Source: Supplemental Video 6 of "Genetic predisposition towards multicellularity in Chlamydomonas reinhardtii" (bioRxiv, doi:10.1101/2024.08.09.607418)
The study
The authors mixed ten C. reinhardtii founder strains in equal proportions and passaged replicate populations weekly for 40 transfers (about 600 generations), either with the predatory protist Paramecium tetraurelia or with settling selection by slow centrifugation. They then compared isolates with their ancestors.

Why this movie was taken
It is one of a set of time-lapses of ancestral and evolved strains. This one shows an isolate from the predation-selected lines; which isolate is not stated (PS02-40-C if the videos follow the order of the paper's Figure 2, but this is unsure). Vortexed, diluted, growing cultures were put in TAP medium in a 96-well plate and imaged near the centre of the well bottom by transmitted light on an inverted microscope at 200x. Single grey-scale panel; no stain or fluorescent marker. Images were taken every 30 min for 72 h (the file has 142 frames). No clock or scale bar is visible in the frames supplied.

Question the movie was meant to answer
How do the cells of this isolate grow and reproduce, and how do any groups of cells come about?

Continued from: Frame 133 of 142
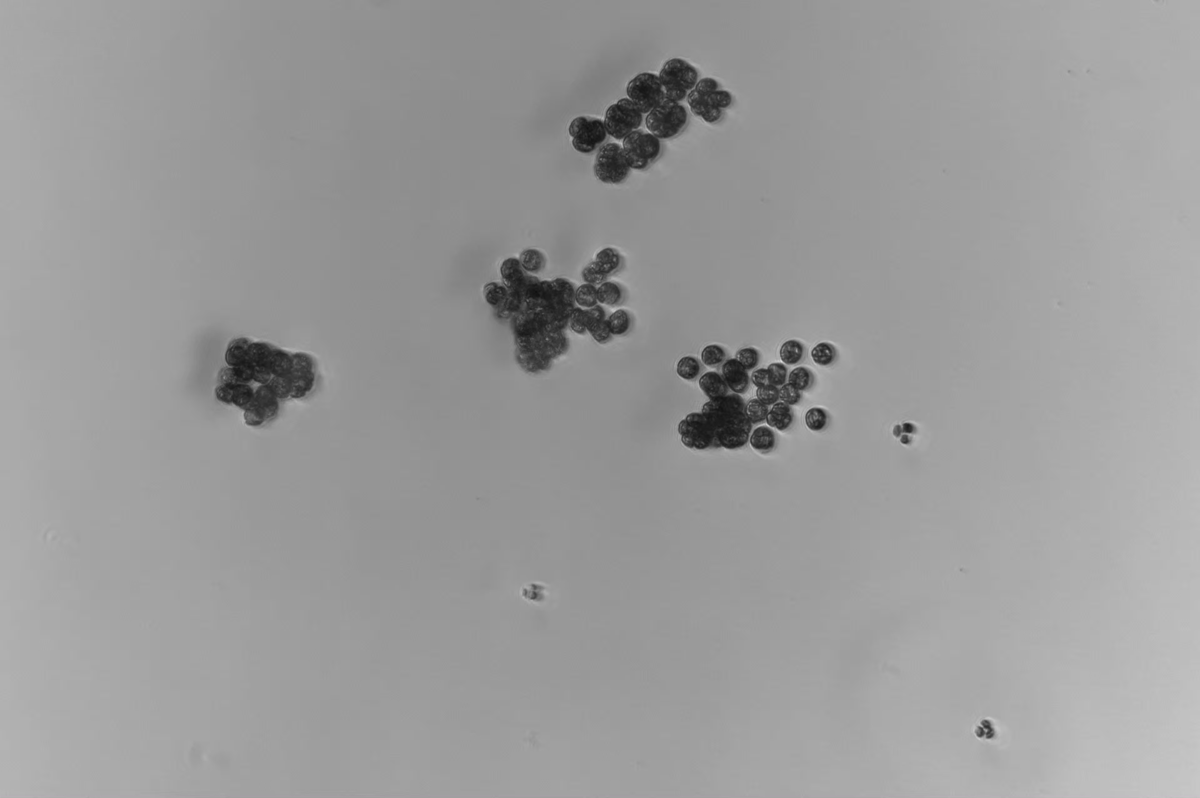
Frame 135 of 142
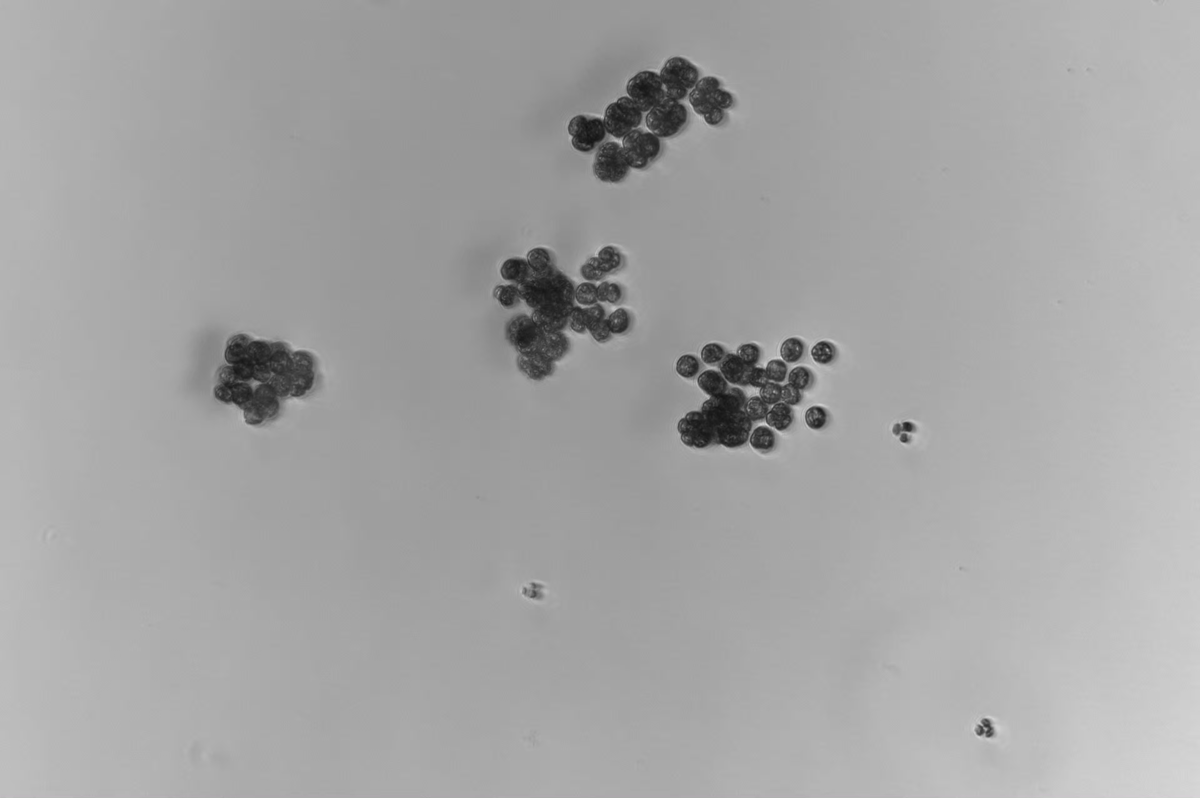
The neighbouring group's dense mass has now yielded, the latest in the series of abrupt openings. By 66.5 h a cleft divides it into an upper mass and a lower part still joined by a waist, and the lower part resolves into about three rounded packets; the upper cells shift while the looser cells on the other side stay put. Over the next half hour it barely moves, so this again looks like stored growth pressure released when a wall or adhesive link fails. The lower packets stay blurred, so some tilting may contribute.

Fission goes on at the same time: one of this group's loosened round cells becomes lobed by 66.5 h and looks split by 67 h, so separated cells here also re-enter division. In the compact group, a dark oval packet among the loose cells holds its shape until 66.5 h, then by 67 h becomes a smaller dark body with paler material beside it, probably daughters slipping out or the packet rolling. The loose cell that divided earlier remains a closed packet.

The uppermost group's splayed daughters spread slightly more but stay together. The trio changes little, and the three smallest groups do not grow.

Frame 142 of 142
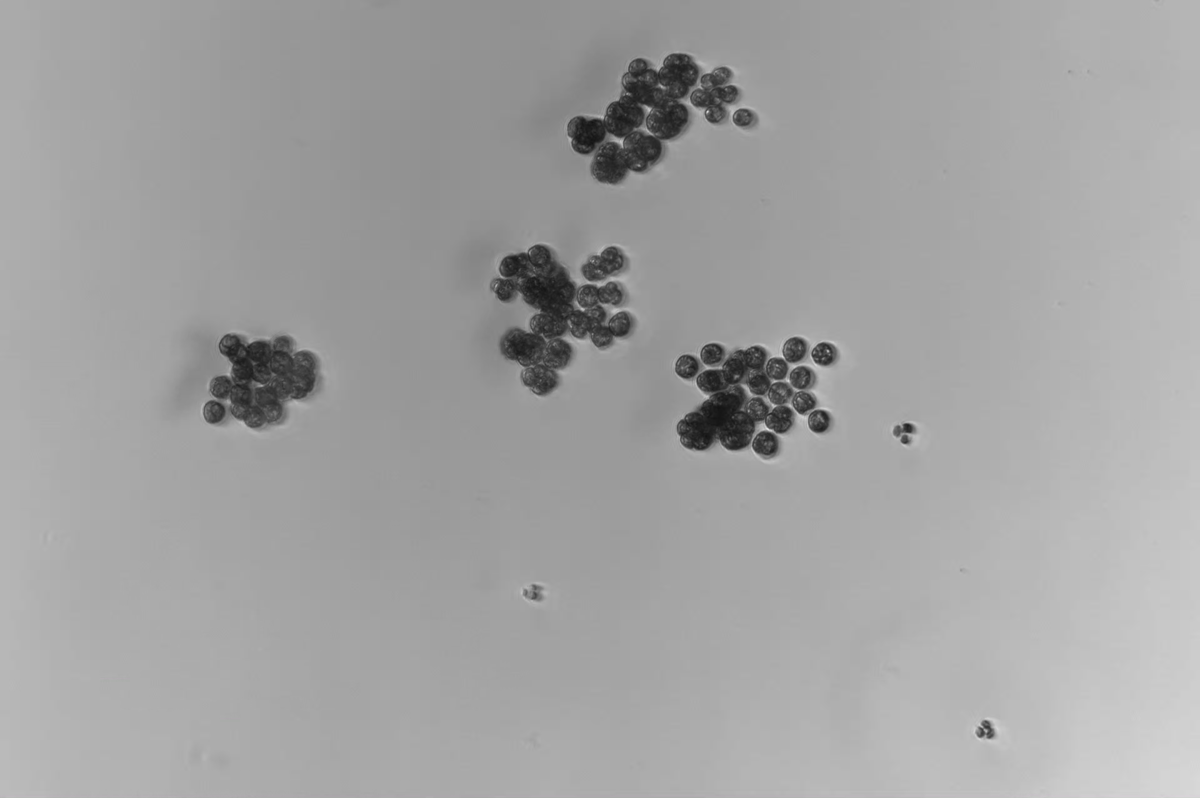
The groups keep opening by separate abrupt failures, now loosening single cells at their edges. In the uppermost group, one splayed daughter bulges out at 67.5 h and stands clear by 68 h, then keeps a gap of about half a cell width to 70.5 h. Another of its rounded packets opens at about 70 h into smaller cells. The trio loosens by 69 h and one cell sits just outside it half an hour later, while its broad knot remains packed. The neighbouring group's lower packets move apart but stay near or touching, and its recently cleaved loose cell has several lobes by 69 h, still together.

These short moves that then stop favour released growth pressure over swimming, though hidden matrix tethers remain possible. Across the movie, the groups enlarge by growth, fission and prolonged retention of daughters, with no visible aggregation. Loosened cells can begin the cycle again: the compact group's cell that cleaved at about 56.5 h still holds its daughters in a packet 14 h later. That is regrouping in place, because no cell is seen to disperse. The three smallest groups never visibly grow.

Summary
This isolate grows as clonal groups: walled cells enlarge, divide by multiple fission and keep their daughters together. Seven small groups are present at the start. In the trio, round mothers widen by about 10%, and all three are cleaved by about 9.5 h. By 11 h they are knots of small daughters, about eight in the clearest one, which stay together and grow. Two larger groups divide in the same hours; the uppermost divides later, one lobe at about 17 to 19 h and the other from about 29 h. From about 26 h, growth pushes lobes apart, often in sudden shifts followed by slow change, as if a wall or matrix link were loaded and then failed. Separation into single cells comes late: the compact group loosens by 54 h, the trio's lower knot opens by 60.5 h, and packets of the uppermost group open at about 66 and 70 h. A loosened cell divides at about 56.5 h and keeps its daughters in a new packet to the end. The loosened cells stay close and do not visibly swim. Three small groups never visibly grow through 70.5 h.

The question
The movie answers much of this. It shows clearly that groups enlarge clonally, by growth, multiple fission and prolonged retention of daughters. Frames 4 to 23 show the trio's mothers becoming knots of daughters, and frames 34 to 121 show the lower knot's daughters still held together. Frames 109 to 142 show delayed, piecemeal loosening, and within them a single loosened cell cleaving into a retained packet (frames 109 to 117). So a group can begin from one separated cell. No groups merge, so aggregation is not needed. The movie does not show how the starting groups arose, what holds the cells, or whether a released cell disperses before founding a new group.

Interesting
1. Packets open abruptly and asynchronously, even between neighbouring knots of the trio. Their mother walls may resist digestion until growth pressure or late hatching enzyme breaks them. In other C. reinhardtii, loss of DYRKP1 or of the matrix metalloproteinases it induces slows hatching and gives walled multicellular clumps (PMC11638089), so such a route is plausible here but untested. I am confident of the timing but only moderately of a wall cause. Staining wall and matrix, adding hatching enzyme (sporangin) and measuring protease expression would test this.

2. Many loosened cells are at least as large as the trio's founders and remain beside their group, and some divide again there. Daughters may therefore regrow to mother size inside the packet and skip the usual small, swimming stage, which could limit dispersal. I am fairly confident of their size and lack of visible swimming, but not that they lack flagella. Fast video, flagellar staining and gentle flow would separate missing flagella, immotility and tethering.

3. Three small groups do not grow while their neighbours do. They could be quiescent, damaged by vortexing, or dead, perhaps as a cost of group life. Arrest is clear; its cause is unknown. Viability dyes, chlorophyll fluorescence, unvortexed controls and transfer to fresh medium would tell.

